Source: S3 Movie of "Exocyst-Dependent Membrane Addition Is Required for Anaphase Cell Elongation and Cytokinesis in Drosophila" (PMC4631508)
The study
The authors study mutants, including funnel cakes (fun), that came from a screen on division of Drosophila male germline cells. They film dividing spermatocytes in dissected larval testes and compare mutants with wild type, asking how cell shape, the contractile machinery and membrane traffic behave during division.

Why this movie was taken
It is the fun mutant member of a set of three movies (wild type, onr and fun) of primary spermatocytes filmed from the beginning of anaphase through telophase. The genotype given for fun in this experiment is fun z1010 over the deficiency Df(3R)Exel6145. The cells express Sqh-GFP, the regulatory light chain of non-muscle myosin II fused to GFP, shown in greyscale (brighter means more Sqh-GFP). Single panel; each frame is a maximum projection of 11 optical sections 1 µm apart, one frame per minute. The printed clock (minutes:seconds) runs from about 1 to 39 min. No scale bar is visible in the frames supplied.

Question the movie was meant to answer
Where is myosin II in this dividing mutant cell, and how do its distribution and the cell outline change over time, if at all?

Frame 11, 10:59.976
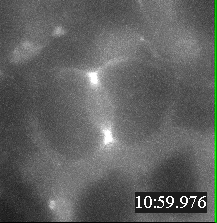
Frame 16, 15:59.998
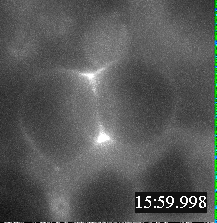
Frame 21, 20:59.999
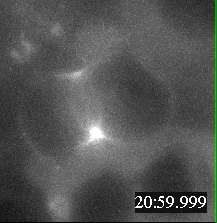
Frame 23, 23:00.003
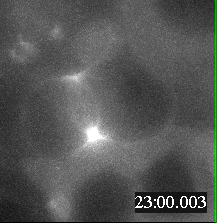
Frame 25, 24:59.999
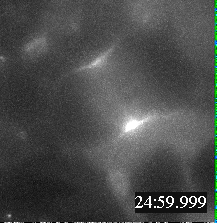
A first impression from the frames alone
Focus-matched frames suggest real loss of ring-face and upper-edge myosin around 17-18 min. Seen: the clumped neighbouring structures act as a focus gauge. They are sharp at 11-14 and 20-23 min and blurred at 15-19 min. Within the blurred set, thin Sqh-GFP tails cross the ring face at 15-17 min but are gone at 18-19 min. Within the sharp set, the upper edge is a bright inward-pointing rod at 11-14 min but a weak crescent at 20-23 min, while the lower patch becomes larger. Inference: a change of focus state alone does not explain either difference. The face and upper edge probably lost myosin or detached within a minute or two, as the lower edge gained. The notes leave ring continuity after 18 min unresolved; this comparison favours a real break or local disassembly, several minutes after closure stalled.

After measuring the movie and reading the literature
Stalled division ring loses myosin on one side
In one mutant fly sperm-precursor cell the stalled division ring loses at least a third of its myosin signal at one edge within about two minutes while the opposite edge keeps gaining, but whether the middle of the ring really breaks at that time cannot be told apart from focus changes.

The decisive test, raw z-stacks of the ring face, cannot be run, so an open ring is not shown.

A dividing spermatocyte should close a myosin ring around its middle. In this exocyst mutant (fun, Sec8) the ring stalls. The first reader compared frames at like focus and argued that near 17-18 min myosin leaves the upper edge and the ring's face.

The focus sets exist: neighbouring clumps are sharp in frames 11-14 and 20-23 and blurred in 15-19. But in 15-19 the gauge sits at its floor, blind to further drift, and the sharp sets do not fully match.

The upper-edge loss holds in 1 of 1 fun cell. Signal falls 37% between frames 17 and 19 and 33% between the sharp sets. It is not mere spreading: a disc twice as wide still loses 29%, the upper half of the cell 50%. Saturation makes these lower bounds. Three focus steps moved this edge by at most 12%. Daughter outlines and median brightness show no step. Against it: the ring tilts, and the edge partly rebounds at frame 22.

The face claim is weaker. The thin line halves at 17-18 min but stays above most control paths; the sharp sets barely differ; and the focus step at frame 10-11 removed even more.

Where the myosin goes is untested. The lower core, saturated, gains only 2% from frame 17 to 19, but lower-half signal steps from 41k to 56k over frames 16-18 and the total is roughly kept. That leans towards redistribution more than local disassembly, without proving it.

The onr (Exo84) cell shows the same lopsidedness, gradually: its top empties over ten minutes while the middle and bottom gain, and refocusing does not bring it back. The wild-type ring simply closes. That is 2 of 2 mutant cells and 0 of 1 wild type; the authors' other cells are not available.

The source paper states that fun and onr rings undergo 'contractile ring rupture'. Fig 3A displays the lopsided end state and Fig 7B lopsided Anillin; the passages read give no side, time or mode. One-sided disappearance of ring myosin followed by furrow return has been filmed in COPII-depleted spermatocytes, and ring detachment and sliding in cpes mutants.

Verdict: a real one-sided loss of a kind already known in this cell type, in cells whose ring rupture is already reported. Only the short timing in one cell is added.

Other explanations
(1) Rotation or z-drift takes the upper edge out of the 11-section widefield stack (about 25%). For: the ring moves and tilts left (upper x 88 to 75, frames 17-23), focus was visibly reset three or four times, the gauge is at its floor in 15-19, and the edge rebounds at 22. Against: focus steps changed this edge by 12% or less; lower edge and daughter outlines did not dim; the loss persists after the refocus at 20.
(2) For the face line only, focus or tilt (about 50%). For: the step at 10-11 removes more (21 to 9); sharp sets barely differ. Against: it coincides with the upper-edge drop, with no visible refocus.
(3) Redistribution: ring material slides or contracts towards the lower edge without being lost (about 40% as the route of the upper loss). For: lower-half signal steps up over 16-18 and the total is roughly kept; in onr mid signal rises 12k to 29k and bottom 34k to 49k as the top empties. Against: the fun lower core gains little at that step, and is saturated.
(4) Bleaching or display scaling (<3%): no step in median; one side rises.

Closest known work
NEAREST: PMC11050551 (2024; passages opened). Sar1 RNAi (COPII) in Drosophila spermatocytes: a myosin light chain-GFP ring forms, the furrow starts, GFP disappears at the lower furrow site, and the furrow returns (Fig 4J, not viewed). Same: cell type, marker, one-sided loss, regression. Differs: COPII rather than exocyst. Left as new: only the short timing in one fun cell.
PMC9550178 (2022; passages opened): cpes mutant; Sqh-GFP rings constrict unevenly, detach, slide or destabilise from an end. Differs: lipid mutant, usually central spindle disengagement first.
PMC4006750 (2014; passages opened): GOLPH3 mutant; Zipper patches or fragmented rings; Sqh-GFP rings fail to form. Differs: no late one-sided loss in passages read.
PMC5303273 (2017; passages opened): Rab1 mutant; 75% of mid-late telophases with unconstricted, fragmented Zipper rings. Differs: fixed cells.
PMC3758542 (Syndapin): abstract opening only, not opened.

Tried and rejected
Straight-line face contrast was weak on a tilted ring; replaced by best-path ridge with offset controls. Lower-edge tracking failed after frame 24 in a check and was re-seeded in a check. Daughter-outline dimming suggested by the difference image did not survive measurement. My earlier statement that the lower side gains no step at the loss was too strong: true for the saturated core, not for the lower-half box. Small upper-edge discs could have missed a spread crescent; wider windows still show the loss. Wild-type edge values in frames 4-8 are unreliable (dim edge mistracked). Onr frames 24-26 not used (defocused).

